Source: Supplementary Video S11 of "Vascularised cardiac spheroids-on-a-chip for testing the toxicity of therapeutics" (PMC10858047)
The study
The authors make spheroids from human iPSC-derived cardiomyocytes, primary human cardiac endothelial cells and cardiac fibroblasts (4:2:1, about 3800 cells each). They keep them in suspension or embed them in a microfluidic chip with a blood-vessel-like network, and test how a drug, vandetanib, affects their beating.

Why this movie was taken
It belongs to the carrier control of the drug test. One spheroid kept in suspension in an ultra-low-attachment well, at day 10 of the culture experiment, is filmed 120 min after adding 0.1% DMSO in medium, with no drug. Companion clips show the suspension condition before and 3 min after DMSO. Single-panel bright field, 10X objective, no fluorescent markers; the spheroid is the large dark body. The methods state recording at 60 frames per second; whether this file keeps that rate is not known. No clock or scale bar is printed. The legend mentions injection into chip side channels, but also says suspension; the methods say the solution was added to the wells.

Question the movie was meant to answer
Two hours after the carrier alone, does the spheroid show contractile movement, and if so, how often and how regularly?

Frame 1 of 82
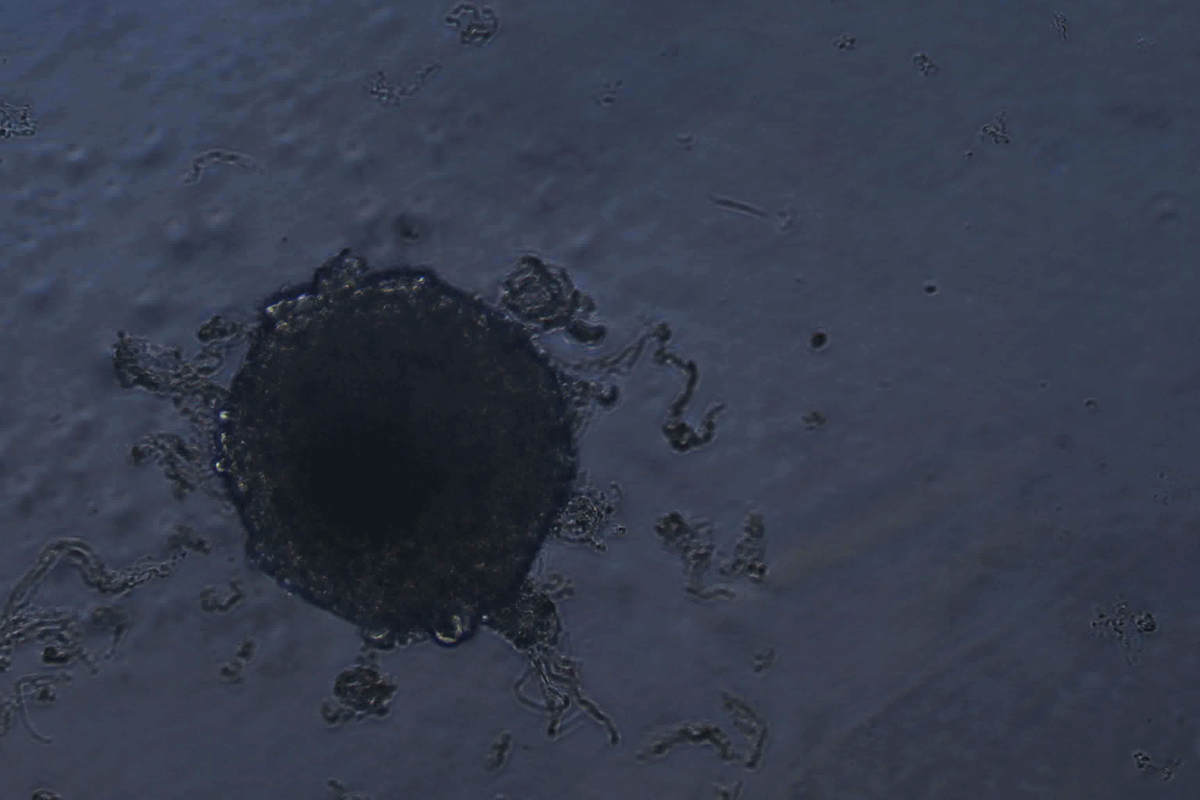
Cardiomyocytes, endothelial cells and fibroblasts have compacted here into one cardiac microtissue, held together by cell-cell adhesions and by matrix that the fibroblasts probably supply. In such tissue, iPSC-derived cardiomyocytes typically depolarise spontaneously; each action potential lets calcium in, triggers further release from the sarcoplasmic reticulum and shortens the sarcomeres. Gap junctions pass the excitation from cell to cell, so a well-coupled spheroid twitches as a unit, then relaxes as calcium is pumped away. The test is whether that rhythm persists two hours after 0.1% DMSO alone, the baseline against which vandetanib, a kinase inhibitor known to block hERG potassium channels, must be judged.

The spheroid is still a cohesive, rounded body with a mostly sharp margin, so the carrier has not made it fall apart. Its centre transmits almost no light, as expected of thick, dense tissue, and this opacity cannot tell living core from dead. A few rounded, refractile cells or blebs bulge from the rim, while granular clumps and strands cling to it or lie nearby, probably shed cells and matrix; when they were shed is unknown. One still cannot show whether the tissue is contracted, relaxed or quiescent; inward movement of the rim and tugging of attached strands would reveal a beat.

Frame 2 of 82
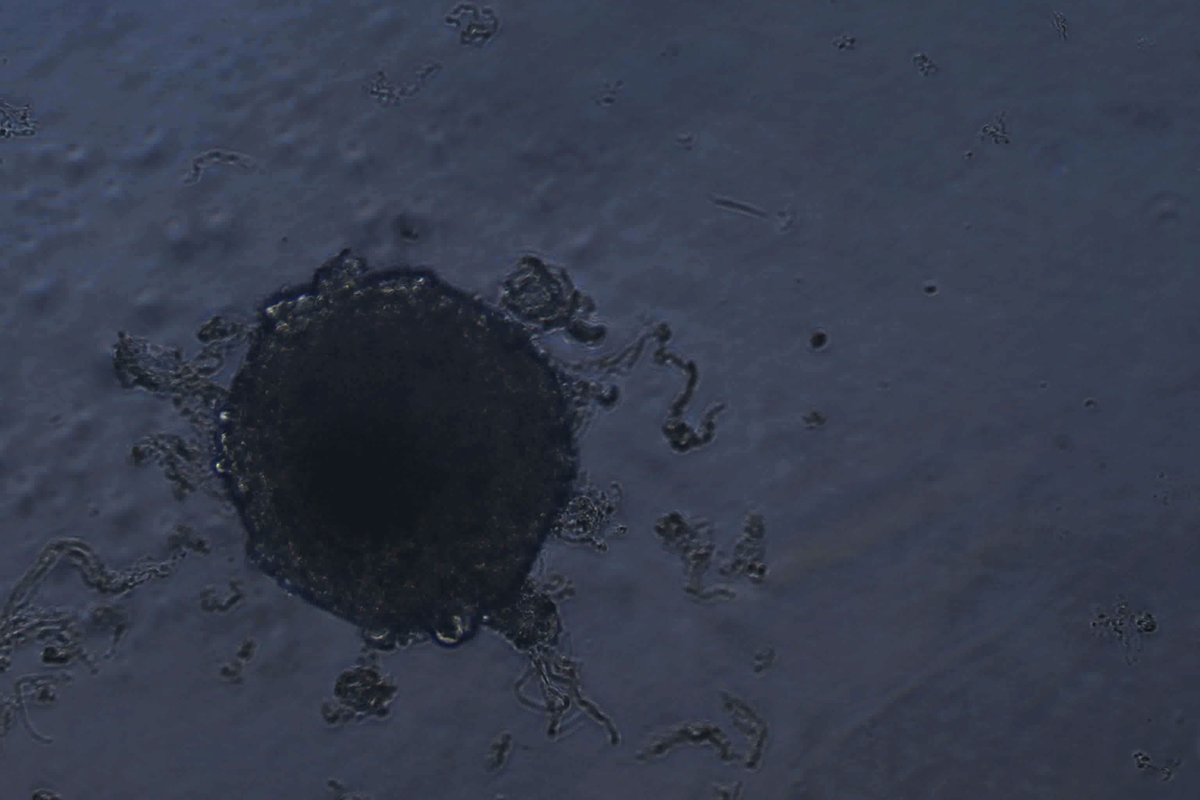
The spheroid makes no detectable movement over this single-frame step: its rim, the rounded cells or blebs on its lower edge and the attached strands all hold their positions. The cardiomyocytes are therefore not in the fast phase of a visible twitch, but the tissue could be resting between beats, paused near a peak of shortening, or not beating at all.

One step says little about rhythm. If the file keeps the recorded 60 frames per second, it spans about 17 ms, whereas iPSC-derived cardiomyocytes usually take a few hundred milliseconds to shorten and relax, and often rest for a second or so between beats. Even an action potential beginning now would probably not yet have moved the rim, because calcium release and cross-bridge force lag behind depolarisation. The stillness is thus no evidence that DMSO has suppressed beating.

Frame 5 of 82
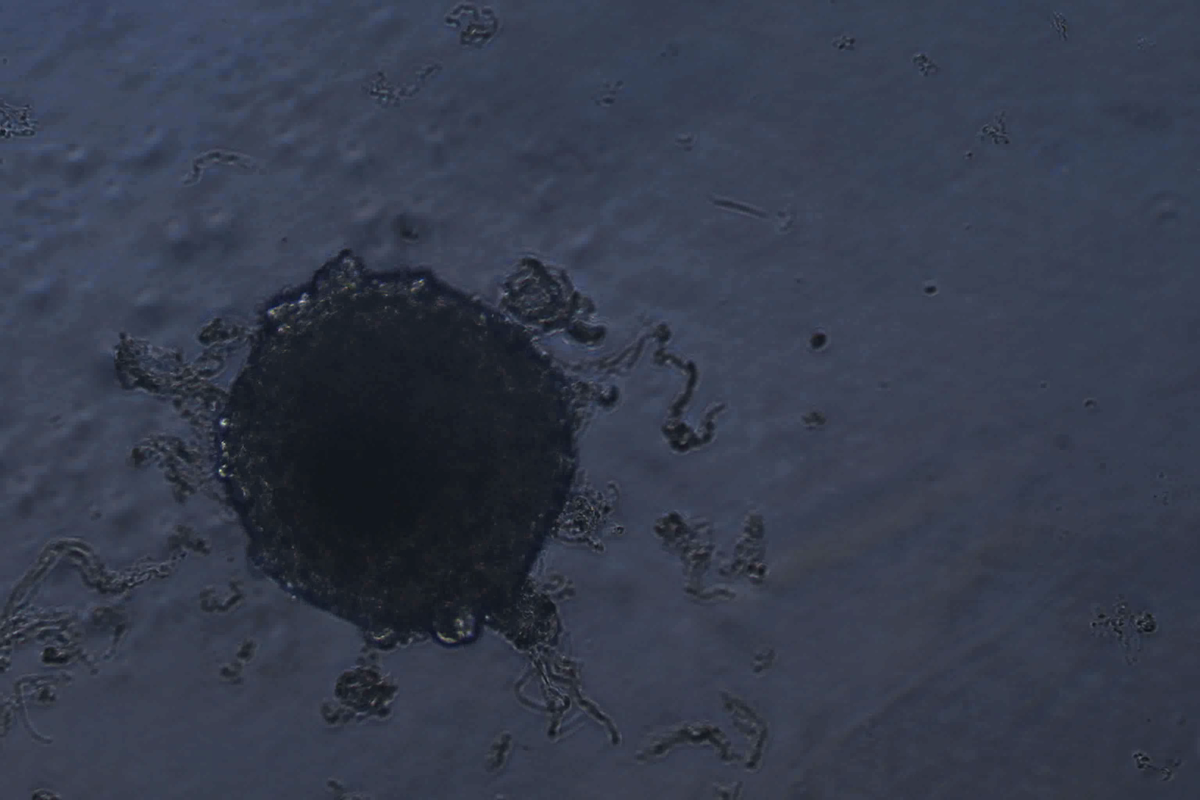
The cardiomyocytes have begun a twitch, and the spheroid narrows as they shorten. Bright cells on the left rim slide down along the margin and inward, while the opposite flank and the clump attached to it are pulled inward too. The distance between the two flanks falls by roughly 1%, and the loose material farther away stays put, so this is neither stage movement nor simple translation. The change is slight at frame 4 and full at frame 5, as expected when calcium has reached the myofilaments and cross-bridge force is building.

The shortening is uneven: the two flanks move most, the upper and lower margins little, and the rounded cell or bleb on the lower edge swings to the right. Cardiomyocytes in a mixed spheroid are probably not aligned along one axis, so their pull shears the surface as well as squeezing it. The stillness at frame 2 now looks like a pause before contraction rather than quiescence. A return of both flanks would confirm a beat.

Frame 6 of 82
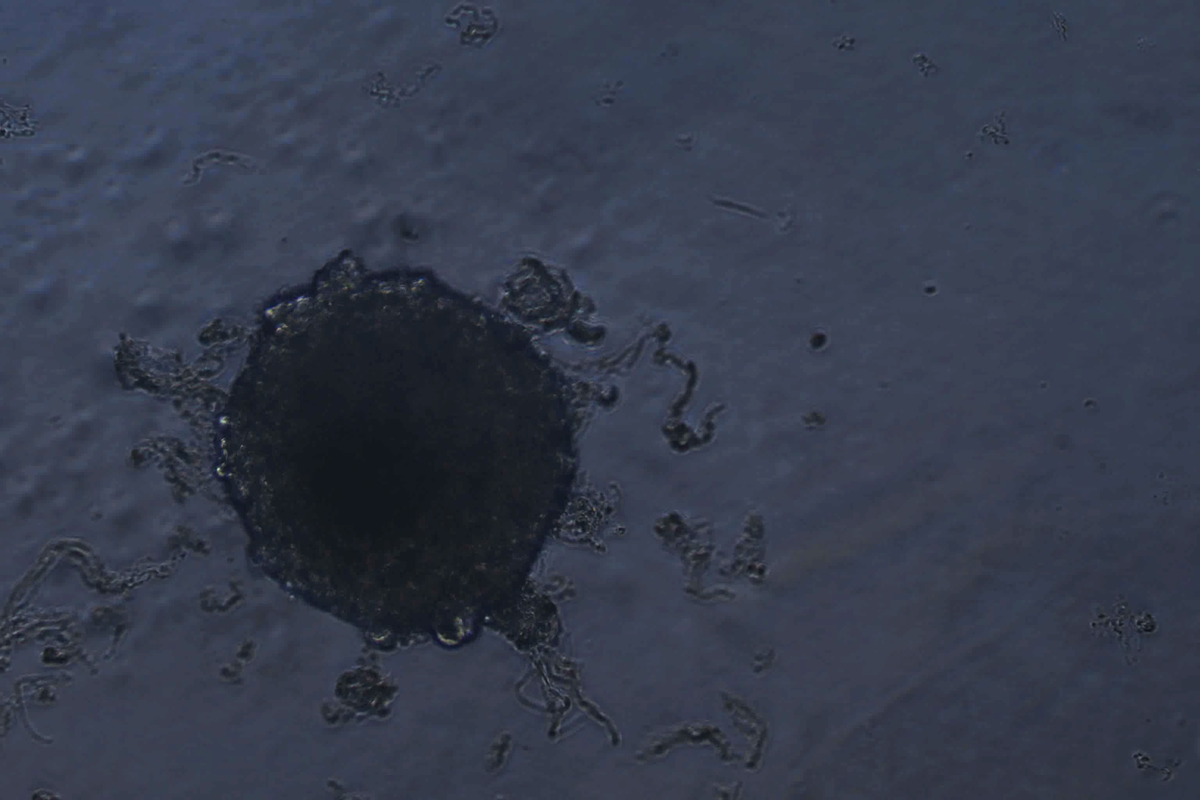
The cardiomyocytes have relaxed, and the spheroid springs back almost to its resting width within one frame. The bright cells on the left rim move back up and slightly outward, and the opposite flank with its attached clump moves outward at the same time. The two sides separate together while nearby debris stays put, which is the reverse of frame 5 and makes this a contraction and recoil rather than drift or passive rolling. The rounded cell or bleb on the lower edge hardly returns, so the tissue has also shifted a little as a body.

Underneath, SERCA is probably pumping calcium back into the sarcoplasmic reticulum while the sodium-calcium exchanger exports some. Cross-bridges then detach, and stretched matrix and cell junctions recoil.

At a true 60 frames per second, the rise and reversal would fit into less than 100 ms, brisk for iPSC-derived cardiomyocytes. The file may therefore have fewer frames per second than the recording, so beat rates cannot yet be given in seconds.

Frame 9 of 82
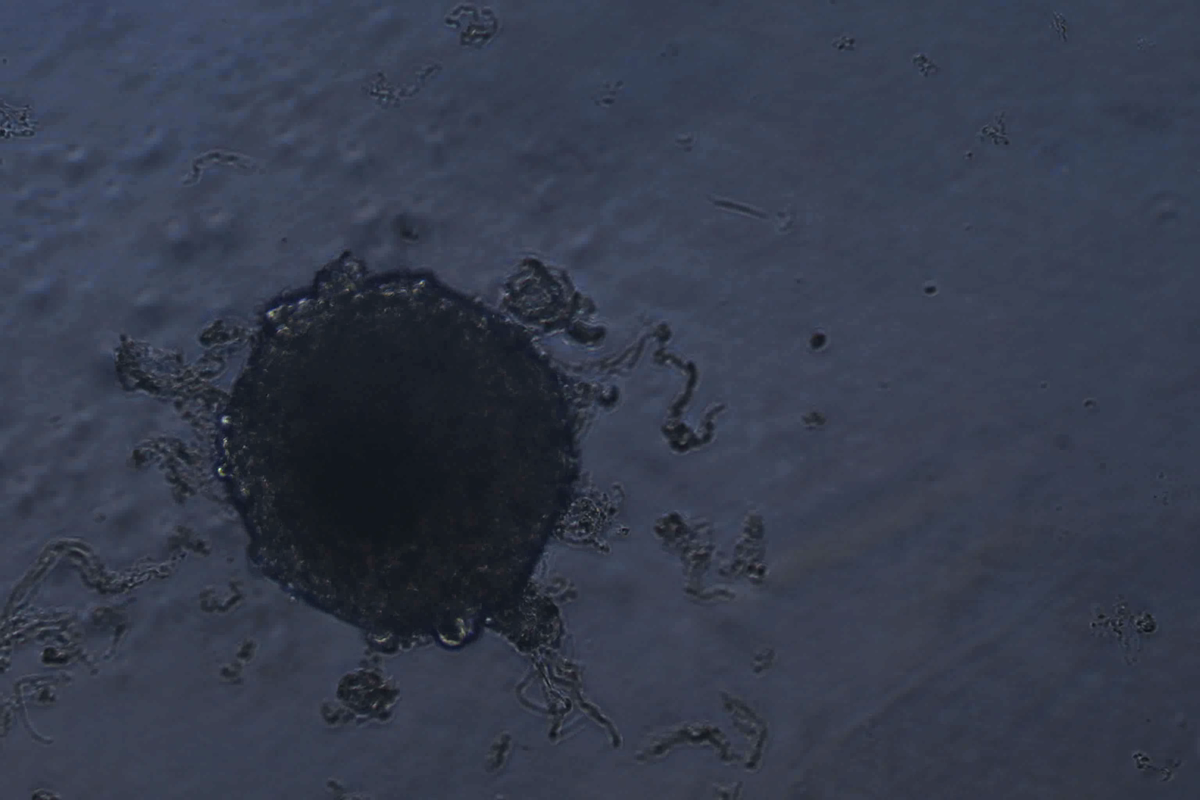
The cardiomyocytes are now resting between beats. The spheroid has regained its resting size by about frame 8 and holds it at frame 9, with no further inward or outward movement of the flanks, as expected once cytosolic calcium is low and few cross-bridges remain attached.

What continues is a slow movement of the whole tissue: the rounded cell or bleb on the lower edge, the upper margin and the flank clumps all creep a little toward the side that bears the trailing strands, while more distant debris shifts far less. This creep goes on while the cardiomyocytes are relaxed, so it probably is not contraction; a poorly anchored spheroid may be settling, rolling or carried by flow. One twitch is now complete, but one twitch does not establish a rhythm. That needs a second contraction, whose timing would give the first beat interval, in frames.

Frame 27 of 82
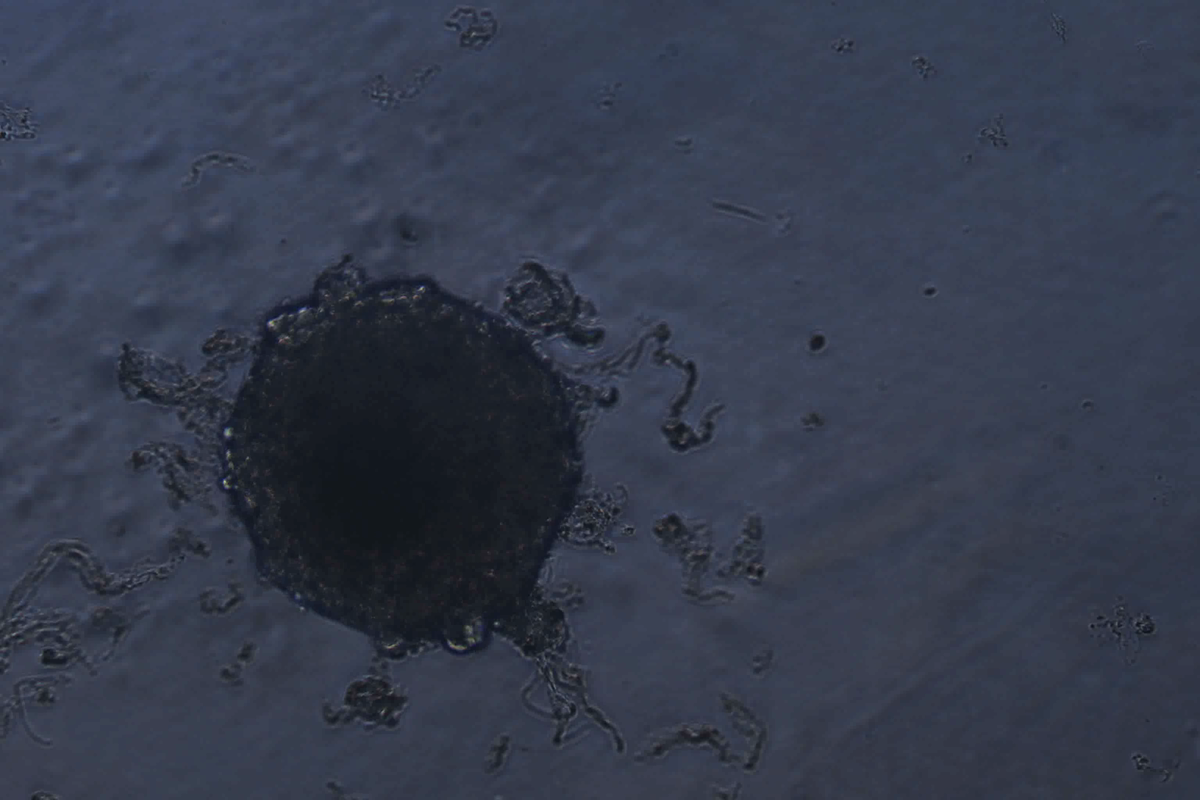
The cardiomyocytes contract repeatedly, so the spheroid is beating two hours after the carrier. Both flanks pull inward together at frames 12 to 13 and recoil by 14, then again at frame 20, partly relaxed at 21 to 22 and back by 23. At frame 27 they begin to narrow once more. With the twitch at frame 5, the contractions start seven and then eight frames apart, each followed by several frames of rest. The bright cells on the left rim slide down along the margin each time and return part of the way, while the upper margin barely narrows, so the same parts of the tissue move in every beat. About one frame in four repeats the one before, so each time is good only to about a frame.

An interval of seven to eight frames at 60 per second would mean about eight beats per second, whereas spheroids of human iPSC-derived cardiomyocytes elsewhere beat at 0.33 to 1.26 per second (PMC12900431). The file therefore probably runs at far fewer frames per second.

Beneath the beating, the spheroid keeps drifting as a body, by about 2% of its diameter since frame 9, and turns a degree or two. Attached clumps go with it while distant debris moves much less. Its size between beats and its cohesion are unchanged.

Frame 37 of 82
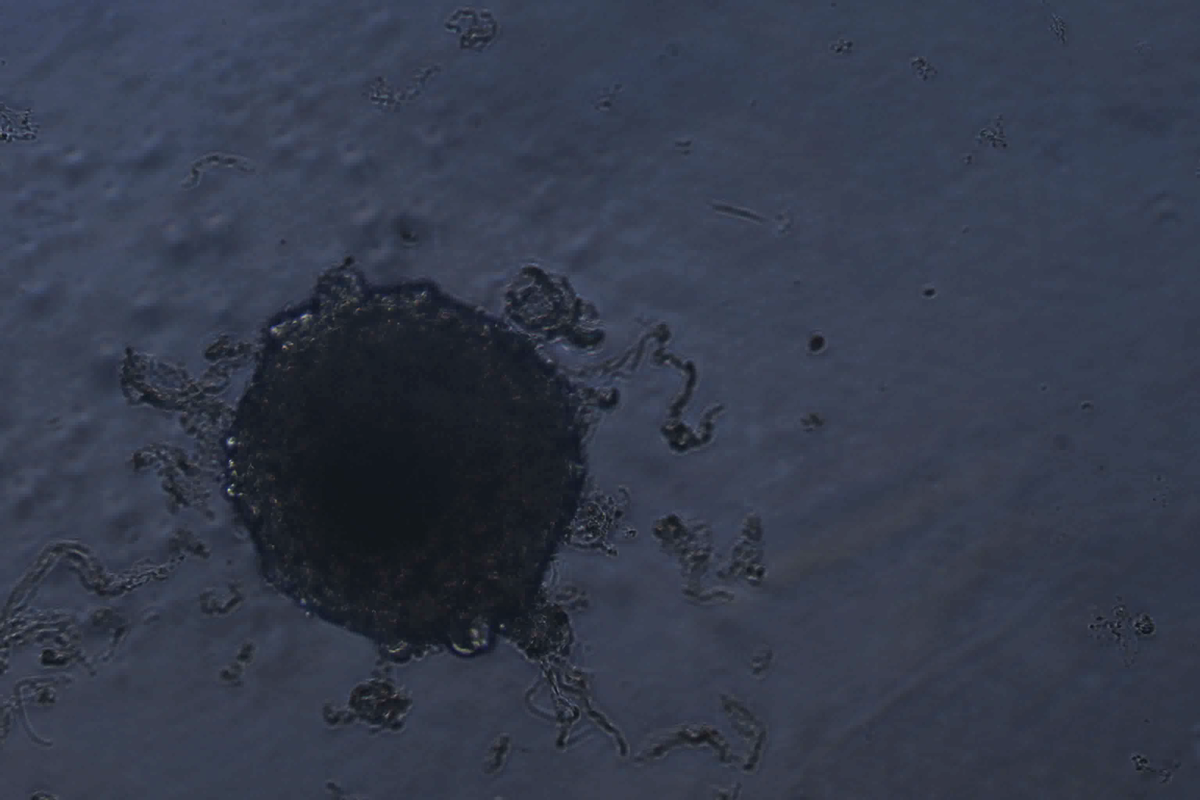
The spheroid beats twice more in this interval and keeps creeping over the bottom of the well. Both flanks pull in at frame 28 and are back at 29; after about five frames of rest they pull in again at frame 35 and are still shortened at 37. The seven-frame interval matches the earlier seven and eight, so the cardiomyocytes are firing at a steady pace, probably driven by one dominant pacemaking region whose excitation spreads through gap junctions.

The whole outline also moves a little toward the side bearing the large rounded cell or bleb and the trailing strands. Clumps on both flanks go along, while debris farther away hardly moves, so the tissue is carried as a body with what clings to it. The tissue creeps during the resting frames as well, so the beats need not be driving it; settling or local flow could do so. The width recovers between beats, which argues against a sustained contracture. Two hours after DMSO the microtissue remains cohesive, with no obvious new shedding.

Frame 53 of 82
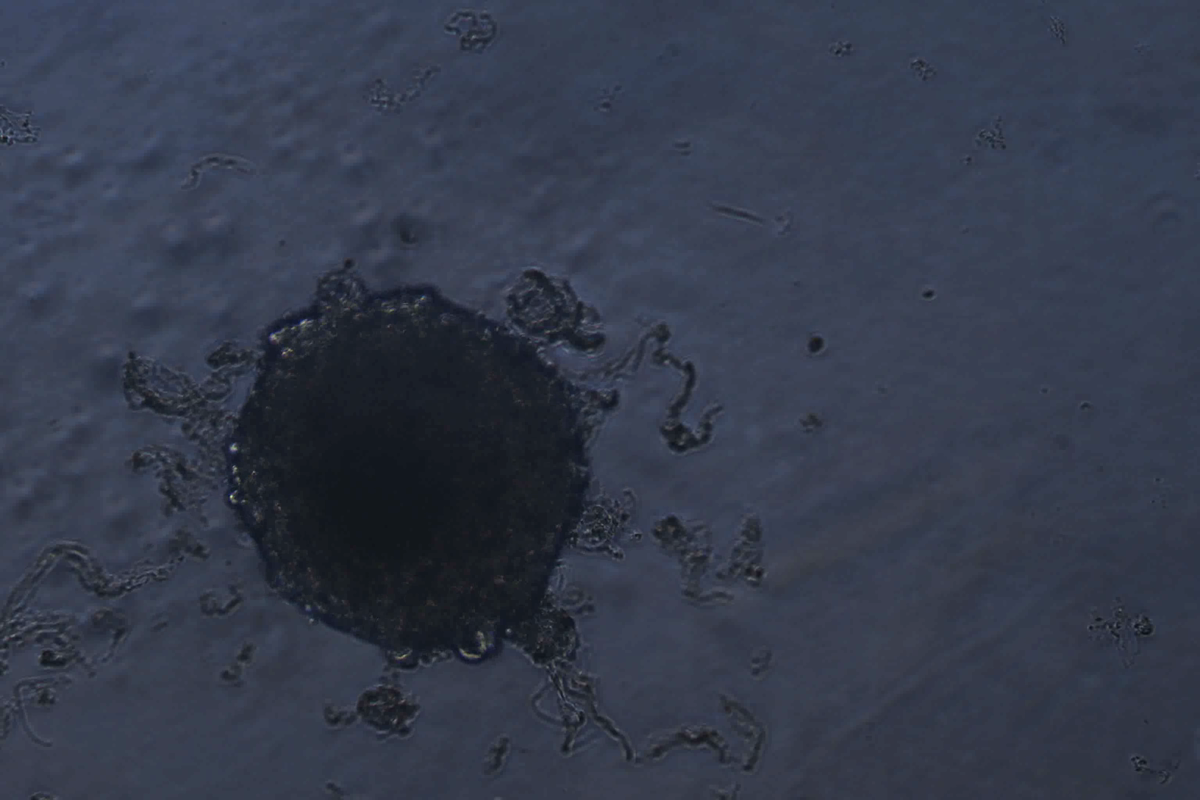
The cardiomyocytes keep their rhythm while the spheroid continues to creep and turn. The tissue is relaxed by frame 38, contracts at frames 43 to 45, relaxes at 46, starts to narrow at 50 and contracts again at 51 to 52. Frame 53 finds it nearly back at rest. Both intervals are eight frames. In each beat the left-rim cells slide down and the opposite flank moves in, then both return most of the way, as in earlier beats; a beat that keeps its form suggests excitation reaches the same regions each time.

The net shift over the interval is larger at the lower end. The rounded cell or bleb there, the clump beneath it and the trailing strands move farther than the upper margin, while distant debris moves much less, and a gap has opened between that clump and a small piece left behind. This fits a slow turn of tissue resting loosely on a non-adhesive surface; flow or settling may drive it. The spheroid regains its width between beats and stays cohesive, so there is no visible contracture or break-up in this interval.

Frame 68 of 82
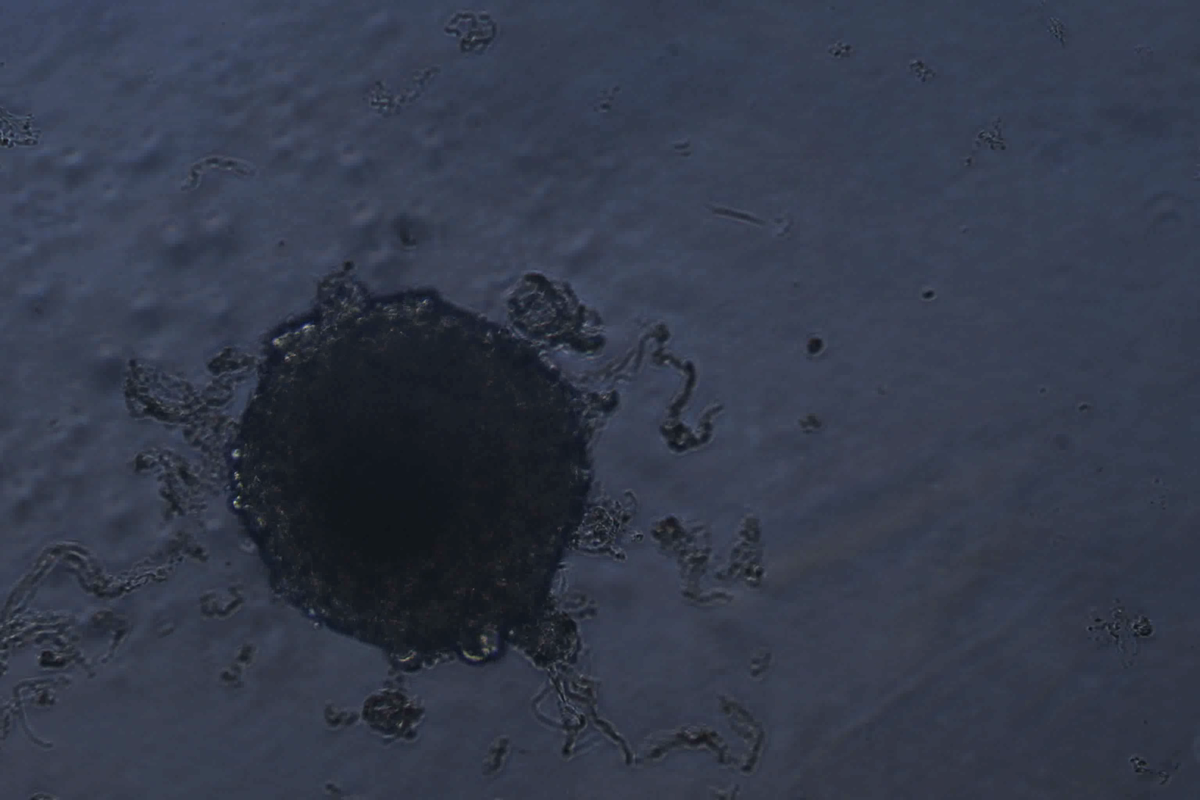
The cardiomyocytes beat on at the same pace. Both flanks pull in at frames 58 to 60 and recoil at 61, then pull in again from frame 66; at 68 the tissue is still shortened and only starting to relax. The intervals are seven and eight frames, with no missed or extra beat so far. The depth is also steady: the outline shrinks by roughly 0.4% on average, with local movements at the flanks of about 1% of the diameter. That steadiness suggests calcium release and reuptake are repeating without visible failure.

The left-rim cells sit noticeably lower than at frame 53, but part of this is the contraction in progress. The underlying creep is slowing; the upper margin, lower bleb and attached clumps have advanced only slightly along the earlier path. The recovery of width between beats and the intact margin suggest that neither contracture nor break-up has followed the carrier.

